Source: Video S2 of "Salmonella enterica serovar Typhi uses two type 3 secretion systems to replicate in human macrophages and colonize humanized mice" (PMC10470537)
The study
The authors delete parts of the two type 3 secretion systems (T3SS-1 and T3SS-2) of S. Typhi strain Ty2, alone or together, and follow the bacteria inside human macrophages and in humanized mice.

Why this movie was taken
It belongs to a live-imaging comparison of strains; wild type in the same cells is in a separate movie. Here PMA-differentiated THP-1 macrophages (adherent cells, phase, grey) are infected with the ΔinvA ΔssaV double mutant, which lacks the export gates of both systems. Bacteria carry the pFCcGi reporter: mCherry (red) is made constitutively; GFP (green) is induced with arabinose before infection only, so it is diluted whenever bacteria divide. Gentamicin in the medium kills extracellular bacteria. Single panel, Incucyte, 20X. Scale bar 200 µm; field 0.34 x 0.29 mm. Printed clock is hours post-inoculation, 02:00 to 30:00, 29 frames (about 1 h apart, inferred).

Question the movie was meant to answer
How do the red and green signals of this strain behave over time inside the macrophages, and does the strain replicate there?

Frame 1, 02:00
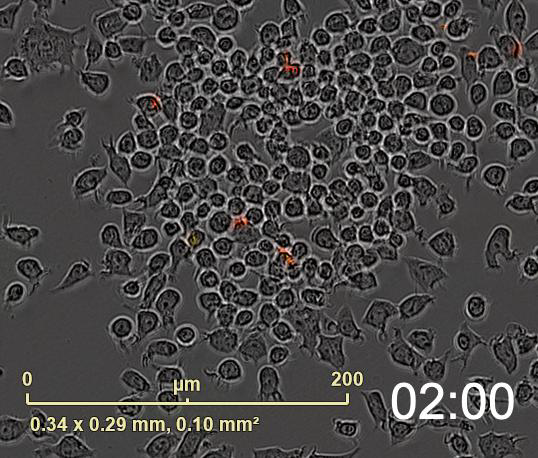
THP-1 macrophages take up Salmonella Typhi and hold it in a vacuole that acidifies and fuses with lysosomes. In Salmonella generally, T3SS-1 drives entry into host cells, while T3SS-2, switched on inside the vacuole, exports effectors that reshape it; whether Typhi needs T3SS-2 in human macrophages is disputed (PMC10634361). Without InvA and SsaV, this strain can export through neither system, so it probably entered by the macrophages' own phagocytosis. The experiment asks whether it can still multiply inside. Division should dilute the preloaded GFP while mCherry, made continuously, increases; bacteria that persist without dividing should keep GFP. Killed bacteria lose the more acid-sensitive GFP first and can stay mCherry-positive (PMC11150401), so lost GFP alone does not mean division.

At two hours the macrophages look intact, some rounded and crowded together, others spread with fine protrusions, and none is obviously lysing. Only about eight sites carry bacteria, as small mCherry-positive patches on or between cells, so most macrophages have no detectable bacteria. One macrophage shows clear GFP along with mCherry, and a few patches have weaker GFP; the rest are mainly mCherry. That early imbalance could reflect killing, division before or soon after uptake, uneven induction or display scaling, so it is not yet evidence of replication. At this magnification, some streaked patches at cell borders could be bacteria still attached outside.

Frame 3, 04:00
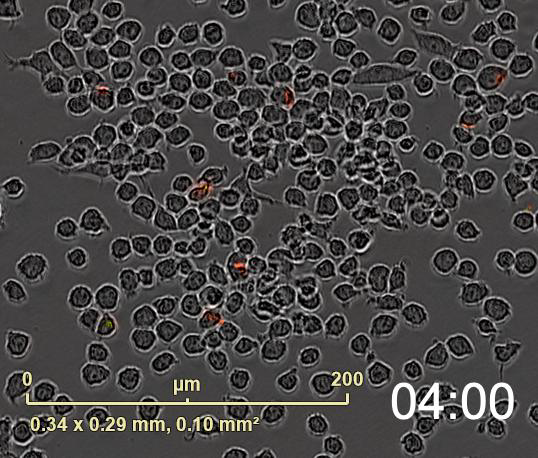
The macrophages change before the bacterial load does. Most cells that were spread with fine protrusions at two hours have pulled in and rounded up, largely by 03:00, leaving only a few elongated cells. Because cells without detectable bacteria round up too, infection of each cell cannot be the direct cause. A shared stimulus is more likely, such as bacterial LPS sensed through TLR4 and cytokines, or disturbance from washing and medium change. The cells keep firm outlines and show no clear lysis, so this reads as loss of spreading rather than death.

The bacteria remain in about ten small mCherry-positive sites, several now lying more clearly within macrophage outlines, which favours uptake. No site clearly expands. The small rise in number includes a host well inside the field, so bacteria coming into focus probably contribute as well as macrophages moving in at the edge. One macrophage probably keeps its GFP-rich bacteria throughout, consistent with little division there. The newly evident host, strongly positive for both reporters at 03:00, looks more mCherry-weighted at 04:00, but GFP and mCherry summed over the cell keep the same ratio, roughly 0.3. Its bacteria have been blurred or rearranged rather than diluted by division.

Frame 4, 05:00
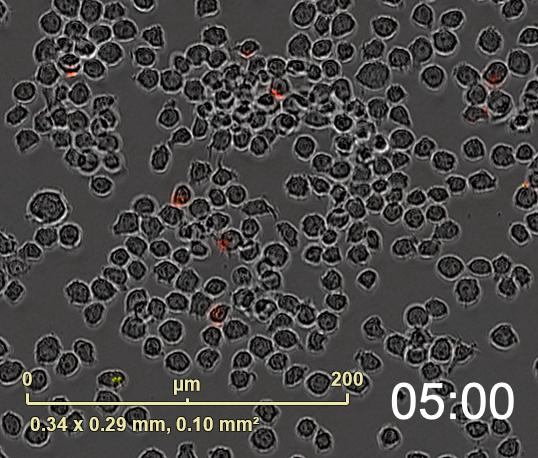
The macrophages keep losing their spread shape and now shift as groups. The last elongated cells have mostly pulled in, including one beside the upper cluster that is now broad and compact, and the cells have regrouped into tighter clumps with bare gaps between them. Rounded cells grip the substrate less, so active crawling, cell-to-cell adhesion and passive drift could all contribute; hourly frames cannot separate them. Outlines stay intact, with no clear lysis.

The bacterial load does not visibly rise: about ten sites remain, each still confined to one cell or its border. The only strongly GFP-positive bacteria now sit as separate bright spots in one macrophage, probably the same host displaced by about 30 µm. Retained GFP argues against much division there, while the spots could be several bacteria or vacuoles spreading apart. The host that was strongly positive for both reporters at 03:00 looks less GFP-tinted again, yet its summed GFP has not fallen relative to mCherry, so loss of sharp focus explains the change better than dilution by growth.

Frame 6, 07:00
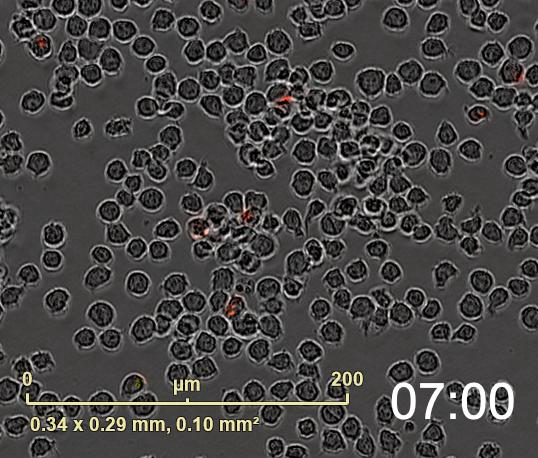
Macrophages still contain the infection without visible bacterial expansion. About eight or nine mCherry-positive sites remain, each about the size of one host cell or less, and none shows a sustained gain or clear spread into neighbours. Two weak sites were lost by 06:00; killing, focus change or, for the one near the edge, movement out of view could explain this. Two infected macrophages now sit in the same compact clump, but they probably arrived separately as cells regrouped, so their closeness is not evidence of bacterial transfer.

The GFP-rich macrophage rounds up as its GFP drops from bright spots to a faint patch, with some mCherry at its rim. Because mCherry does not rise to match, GFP degradation, bacterial damage or defocus fits at least as well as dilution by division; the earlier case for persistence there is weaker.

Most macrophages look intact, but a few are grainy or irregular, possibly dying, including some without detectable bacteria.

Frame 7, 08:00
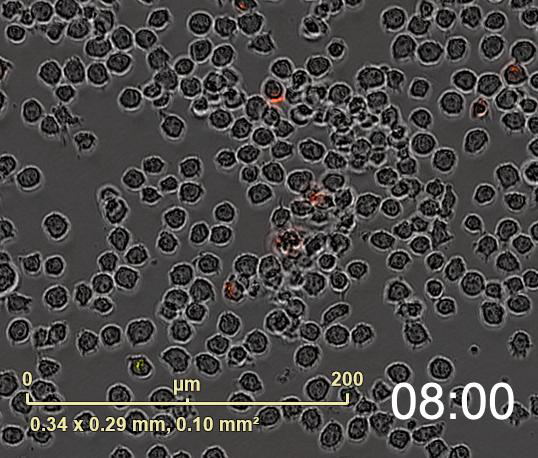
One infected macrophage becomes coarse and hazy, more likely because it has lifted out of focus on its clump than because it is losing integrity. In the central clump, the cell that already had hazy mCherry at 07:00 probably becomes the blistered-looking cell with mCherry scattered across it and in a faint halo. Its summed mCherry is about the same as an hour earlier, so the bacteria neither multiply nor visibly leak away; early pyroptosis or apoptosis cannot be excluded. The clump and its two infected cells have shifted together by roughly 50 µm, while hosts above and below it hardly moved, which suggests a loosely attached group of cells shifting as a unit.

The GFP-rich macrophage shows distinct GFP spots again. Because arabinose induction ended before infection, renewed synthesis is unlikely: the fading I noted at 07:00 was probably mostly defocus, and bacteria that have divided little again fit best there.

About eight sites remain, most still confined to one cell or its border, but membership turns over: one near a corner is no longer in view and another appears at the top edge, probably as macrophages drift. Replication is still not evident.

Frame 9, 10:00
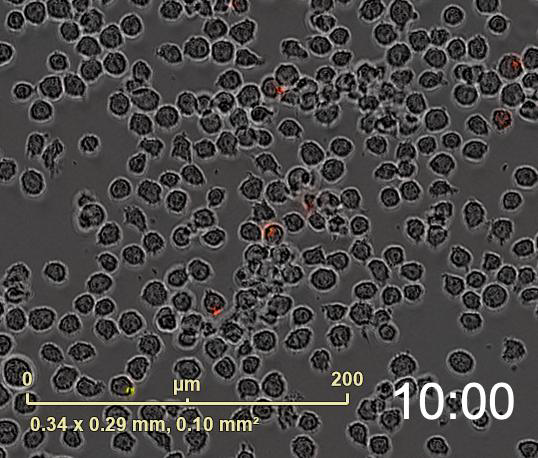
Macrophages still hold a small bacterial load at ten hours, with one possible start of growth. About eight sites remain and none visibly seeds neighbours, so net replication is not evident; slow division balanced by killing would look much the same.

In the central clump, the hazy infected host is still blurred at 09:00 but by 10:00 has a smooth round outline with mCherry and slight GFP inside, while the other has become the hazy one. Judged by their places relative to each other, this fits macrophages climbing over one another in a loosening clump and so leaving focus, although the two could have exchanged places.

Near the field's side edge, one small macrophage rounds up, its mCherry resolves into several spots and its summed signal rises by about a third. Sharper focus or vacuoles dispersing could contribute, but early growth is possible there. The GFP-positive bacteria now lie as a tight pair at their host's margin; GFP still visible with mCherry favours little division there, but cannot show whether they are alive.

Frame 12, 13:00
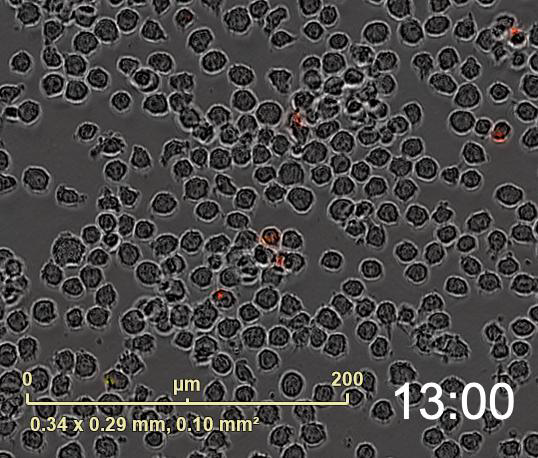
One infected macrophage near the side edge now shows a steady bacterial gain, while the others stay flat. Its summed mCherry nearly doubles between 10:00 and 13:00, increasing at every hourly step, with no visible GFP. An infected neighbour shows no such trend, so a field-wide brightness change cannot explain it. Slow bacterial growth fits best; gradual improvement in focus or uptake of further bacteria is less likely.

All eight sites at 10:00 have a likely counterpart at 13:00, although the hosts have shifted by tens of micrometres, and each still spans about one host cell or less. Stable mCherry elsewhere fits non-growing survival, slow growth offset by killing, or slowly decaying fluorescent protein in dead bacteria.

In the central pair, the hazy host probably comes alongside its partner by 11:00 with sharper mCherry. The other shows overlapping GFP and mCherry at 11:00 and 12:00, then mainly mCherry. GFP should not be made anew, so these bacteria probably kept label that was hidden earlier by focus or orientation.

The GFP-rich host's signal dims to a faint patch by 13:00, as it did before recovering at 08:00, so defocus remains as likely as loss. Near the top edge, one site's mCherry weakens from 11:00, possibly from killing or focus change.

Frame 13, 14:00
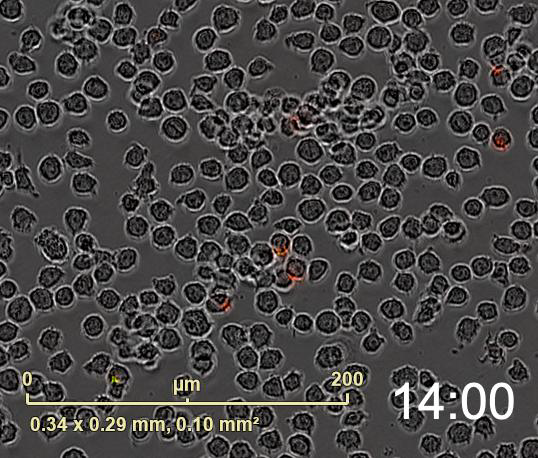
The bacteria stay confined to the same few macrophages, and the returning GFP argues against much division in two of them. All eight sites at 13:00 have likely counterparts, none larger than about one host cell. The GFP-rich host again shows a sharp GFP spot after fading, so that dimming was probably mostly defocus or bacterial repositioning. In the central pair, one host again shows GFP overlapping mCherry, supporting retained label. Neither signal proves the bacteria are alive.

In the infected macrophage nearer the side edge, mCherry goes from a rim along one margin to several spots across the cell. Vacuoles redistributing or the host turning fits better than growth in a single hour.

Macrophages in the upper clump crowd into overlapping layers, and mCherry there becomes a weaker streak between cells, so focus could explain that loss. One ragged, blebbed macrophage without detectable bacteria is probably dying, suggesting that not all death here requires a visible bacterial load.

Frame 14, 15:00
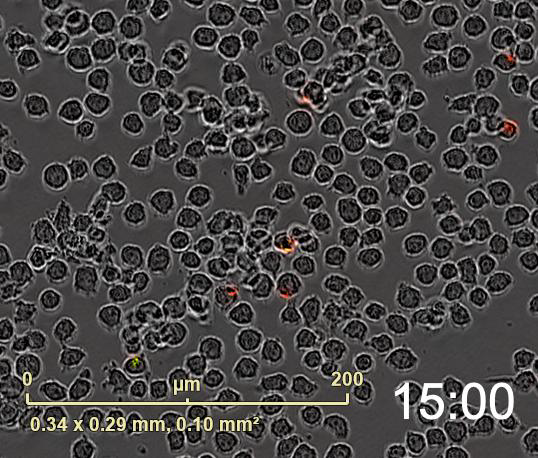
The macrophages still confine the bacteria, and brightening this hour has two different meanings. In one host of the central pair, GFP and mCherry strengthen together and overlap more. Division would dilute the GFP, so a better focal position or bacteria gathering within the cell fits better. Near the side edge, mCherry condenses from several spots to one compact patch, which looks like redistribution, but the summed signal also rises by about a quarter and is now roughly three times that at 09:00, without visible GFP. That continued climb in one host fits slow growth.

The central pair moves apart, from roughly 20 to 30 µm, and each host keeps its own bacteria, with no visible transfer. As the upper clump loosens, its infected macrophage reaches a freer edge and its mCherry sharpens beside or under it, supporting focus over killing as the cause of the earlier fading. The GFP-rich host keeps its distinct GFP spots, consistent with little division.

Seven sites remain evident; the faint site near the top edge is no longer detectable, which killing, defocus or movement could explain.

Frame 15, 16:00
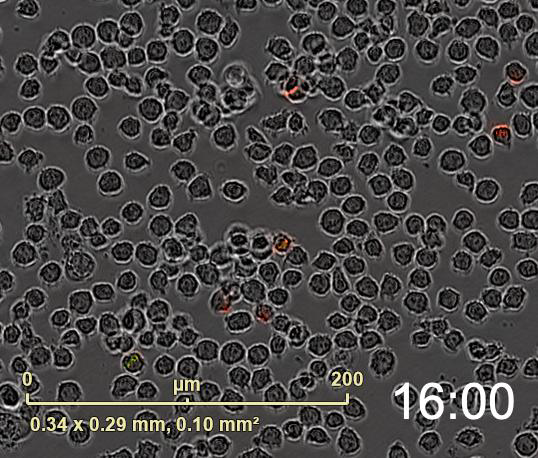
Macrophages keep rearranging while their bacterial load holds steady for the hour: all seven evident sites at 15:00 have likely counterparts at 16:00, none larger than about one host cell. In the central pair, the GFP-positive host is now a compact cell at its clump's free margin. GFP and mCherry still overlap inside it, though its mCherry halo has shrunk, which fits regrouping or better focus and offers no sign of growth. Its partner has probably moved about 20 µm away with weaker mCherry, and neither leaves visible bacteria in a neighbour.

In the upper clump, mCherry sharpens into a streak across or between overlapping cells, so an intracellular position is uncertain there. Near the side edge, mCherry again breaks from one patch into several spots. Its sum is unchanged this hour, so bacteria or vacuoles have redistributed, but the load there stays about three times that at 09:00. The GFP-rich host retains spots, slightly more spread and dimmer, a change within earlier fluctuations.

One pale, swollen-looking macrophage without detectable bacteria sits on a crowded clump; it may be dying or simply lifted out of focus.

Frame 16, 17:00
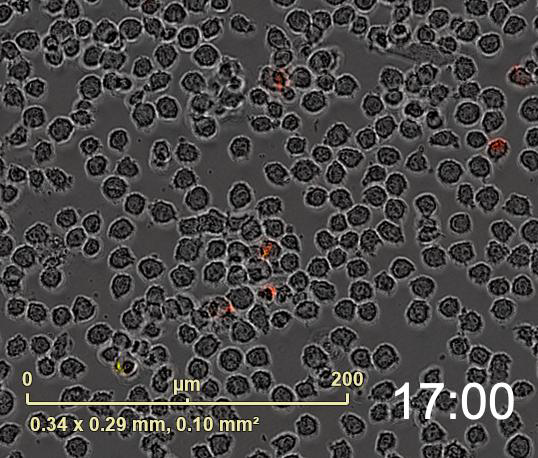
Macrophages in the central clump close ranks again, bringing infected hosts nearer together without visible transfer of bacteria. The GFP-positive host, at a free margin at 16:00, is now packed among neighbours. The infected cell below it lies about 25 µm away instead of roughly 45 µm. The GFP-positive host's label changes from a compact spot to a narrow streak near a cell border, mostly mCherry with some GFP, so repositioning or defocus explains the GFP drop better than one hour of division. The lower cell's mCherry brightens into a crescent against a dark, compact cell body. Bacteria gathering on one side could produce this, and host shrinkage before death is possible but unproven.

All seven sites have likely counterparts, still without net expansion. Near the side edge, mCherry gathers once more into one compact patch, while the upper clump's streak becomes diffuse. GFP-rich bacteria now sit at the rim of a rounded, bright-edged macrophage; their retained label still argues against much division. A faint grainy remnant among uninfected-looking cells probably marks a macrophage that died without a detectable bacterial load.

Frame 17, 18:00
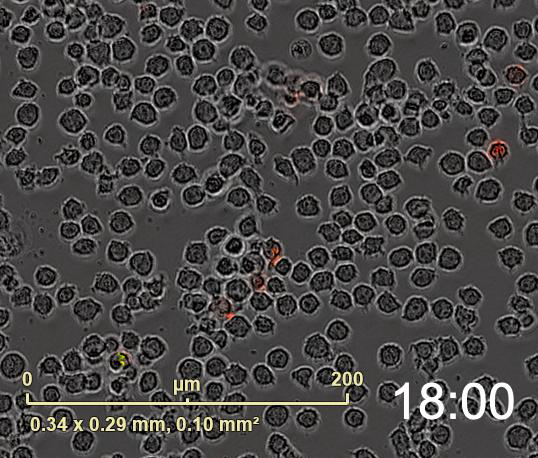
The side-edge macrophage carries its largest bacterial load so far, while the other six sites from 17:00 have likely counterparts without lasting gain. There mCherry divides into several spots that cover much of the cell, and its sum rises by over a third in this hour, to roughly four times that at 09:00, still without visible GFP. The host remains compact and bright-rimmed. Bacterial growth over nine hours fits this one cell; focus may exaggerate the last step.

In the central clump, the GFP-positive host reaches a free margin again, and its mCherry-weighted streak now extends to its border with a neighbour. That could be bacteria at the cell edge or overlapping cells; transfer is not shown. The host below trades its mCherry crescent for weaker signal across a small but still outlined cell. Redistribution or defocus fits, and it has not visibly lysed, though shrinkage before death remains possible.

The GFP-rich bacteria brighten into a compact cluster, again supporting retained label and little division. mCherry in the upper clump is hazy over blurred, overlapping cells.

One uninfected-looking macrophage trails a thin tail, suggesting some cells still crawl. Elsewhere, a speckled, pale-bodied cell without detectable bacteria may be dying.

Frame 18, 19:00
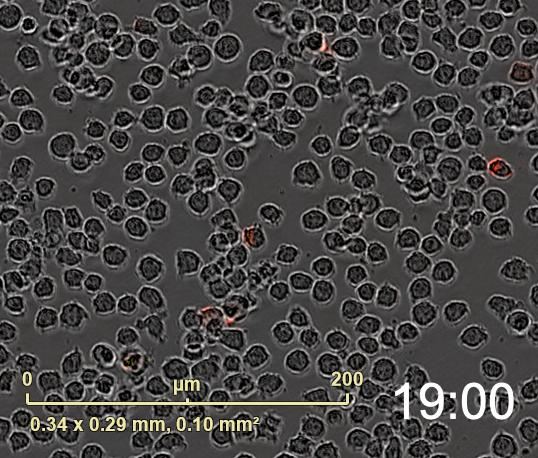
The central infected pair separates, and both hosts probably keep their bacteria. The former GFP-positive host sits at its clump's free edge, with mCherry confined to one side and little visible GFP. Its partner has probably moved about 30 µm to join the infected macrophage below, because mCherry there now occupies two separated patches of similar strength instead of one. Nearby macrophages look coarse and fragmented without detectable mCherry, so some uninfected-looking cells may be dying.

Near the side edge, the heavily loaded macrophage stays compact and bright, its summed mCherry close to the 18:00 level and more than three times that at 09:00.

A weak mCherry-positive macrophage near the top edge, also faintly present at 18:00, may be the site missing at 15:00, which would make killing there less likely.

GFP-rich bacteria dim to a diffuse patch with an mCherry-tinted rim; similar dimming has reversed before, so this is not evidence of division. The upper clump's infected region has shifted by roughly 35 µm and its mCherry sharpens between cells. No other site shows clear expansion.

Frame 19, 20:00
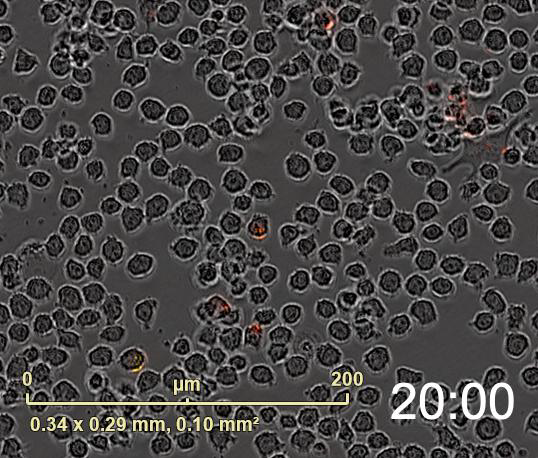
The infected macrophage near the side edge, whose bacterial load had grown for about nine hours, has probably broken down and dispersed its bacteria. The bright, compact cell seen at 19:00 has no clear counterpart. In its area, mCherry-positive specks now extend over roughly 60 µm, across a ragged clump, at neighbours' margins and on a thin, ridged sheet near the lost cell's place. Summed mCherry in this region is close to its 19:00 level, which fits the same bacteria being scattered and then contacted or engulfed by neighbours. Multiplication could not explain so wide a spread in one hour. Lysis itself falls between frames, and whether the specks are live bacteria or fragments is unknown; a drifting infected clump remains possible. The sheet could be a cell remnant, or a flat, spread macrophage like the uninfected-looking one seen in this part of the field at 17:00. The weakly mCherry-positive cell nearby has also lost its certain counterpart.

Elsewhere the load is flat. The free-edge central host shows mCherry with slight GFP again, supporting its identity as the former GFP-positive cell. Below it, two mCherry sites sit in separate cells about 25 µm apart, matching the two patches at 19:00. The GFP-rich host regains sharp spots, still indicating little division.

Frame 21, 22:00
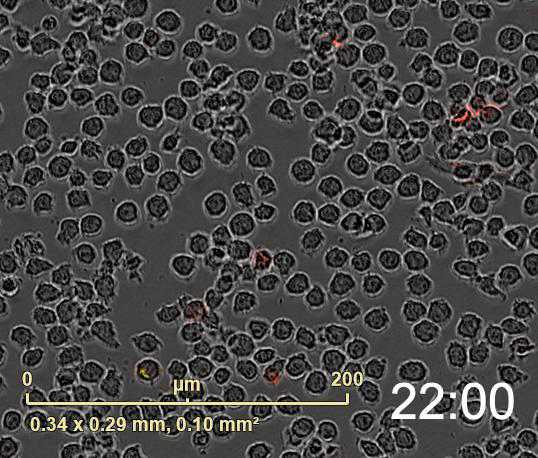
The thin sheet near the side edge behaves like a live, flat macrophage and not a dead remnant. It persists, draws up around 21:00 and by 22:00 stretches to about 60 µm with tapered ends, carrying faint mCherry along its margins. It may have picked up scattered bacteria or debris, perhaps while lying beneath rounded cells; debris pulled along by neighbours remains possible. The bright host lost at 20:00 has not reappeared as a single cell, so its breakdown still fits.

In the adjacent clump, mCherry goes from scattered specks to haze around several cells at 21:00, then to a bright streak among them. Regrouping or improved focus would account for this, but without visible GFP some division cannot be excluded. The site spans roughly 35 µm and overlapping cells, so shared infection, debris uptake and stacking look alike.

The two lower central hosts separate from about 25 to 65 µm, mostly within the first hour, each keeping its bacteria. The partly GFP-positive host rejoins a cluster, and the GFP-rich host retains a sharp spot, so preloaded label has lasted 22 hours there. Replication is still not evident across the field.

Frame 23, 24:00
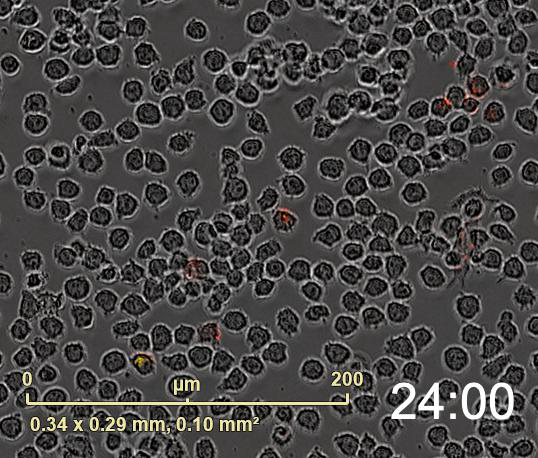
Crowded macrophages near the side edge separate and show that several of them carry bacteria. The streak at 22:00 breaks up by 23:00, and by 24:00 mCherry lies in or against about four or five distinct cells, with a small spot beside another. This spread weakens simple stacking as an explanation and supports the 20:00 reading that neighbours took up bacteria or debris from a broken-down host. Drift of infected cells, or growth with diluted GFP, remains possible; the signal per cell is modest.

The flat sheet broadens, then turns and stretches to about 60 µm, with a ruffled edge and fine fibres. Such remodelling further supports a live, spread macrophage over a dead remnant.

The upper clump's mCherry is last seen near the top edge at 23:00, so it may have left the field rather than been cleared. The three central hosts keep separate bacteria. GFP-rich bacteria fade at 23:00 but brighten again at 24:00. Their summed GFP is little changed, while mCherry is now over one and a half times its level at 14:00 to 17:00, consistent with at most limited division or with protein made without division.

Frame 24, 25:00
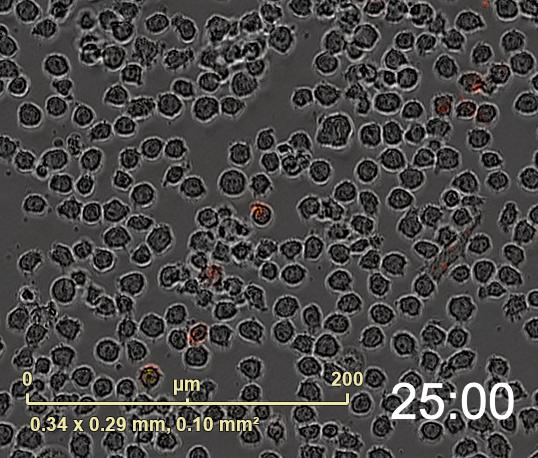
Infected macrophages near the side edge keep their own mCherry as they move apart, which strengthens the reading that several hosts there carry bacteria. About four separate cells remain positive with similar modest signal, so association with bacteria or debris looks stable this hour, without visible expansion. How the bacteria reached them is still unresolved.

The free-edge central host changes from a jagged cell to a smooth, bright-rimmed sphere, while its mCherry goes from a compact spot to an arc along one margin that blurs past its edge. Rounding with vacuoles pushed aside fits; early death or leakage is possible. Its slight GFP tint persists, and one hour is short for much growth. The other two central hosts keep their bacteria, and the GFP-rich host shows several dimmer spots, a change within earlier fluctuation.

The flat sheet stretches again, carrying mCherry specks. One unusually large, folded macrophage without detectable bacteria may be swollen, fused or two overlapping cells.

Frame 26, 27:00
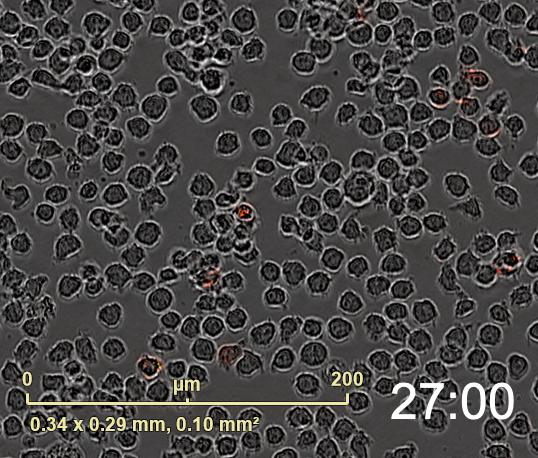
The flat, spread macrophage with mCherry specks shortens by 26:00, and by 27:00 no sheet remains. mCherry now lies in and around a compact clump about 50 µm away, near the side edge. The macrophage may have retracted and moved there, or neighbours may have taken up its bacteria; a different infected clump entering the field is also possible.

The free-edge central host regains a jagged outline, then becomes a compact cell with discrete mCherry spots inside, making the leakage I considered at 25:00 less likely. The lower host loses its crisp outline as mCherry becomes diffuse: spreading, defocus or early damage could explain this.

About four side-edge macrophages still carry modest mCherry, without clear growth. mCherry reappears in the upper clump, suggesting that its bacteria had left view rather than been cleared. GFP-rich bacteria brighten at 26:00, then show only small GFP spots at 27:00. Their mCherry stays near the raised level seen at 24:00 through this swing, so defocus explains the GFP drop better than dilution in one hour, while limited earlier division remains possible.

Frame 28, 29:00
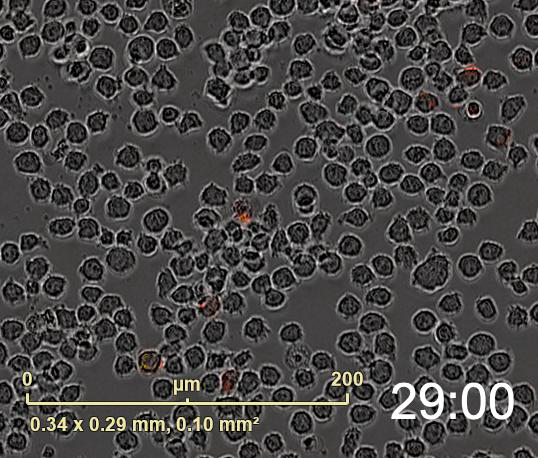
The free-edge central macrophage probably dies over these two hours. At 27:00 it was compact and bright-rimmed; by 28:00 it has lost that rim and turned speckled, and at 29:00 it remains a grainy body. Shrinkage followed by membrane failure fits, and persistence over two frames makes defocus less likely than before, though the death pathway cannot be named. Its bacteria gather at one margin with GFP again overlapping mCherry, so undiluted label persists and a burst of replication is an unlikely cause. An uninfected-looking cell nearby also becomes a speckled remnant, so background death continues.

The lower host that blurred at 27:00 regains a clear outline, making early damage there less likely. In the side-edge group, about four hosts keep modest mCherry, and one small, bright-rimmed cell may be shrinking before death. The infected clump at the field's edge is nearly gone by 28:00, perhaps by drift. GFP-rich bacteria go from a bright marginal spot to a diffuse patch, within earlier swings. Net replication remains unproven.

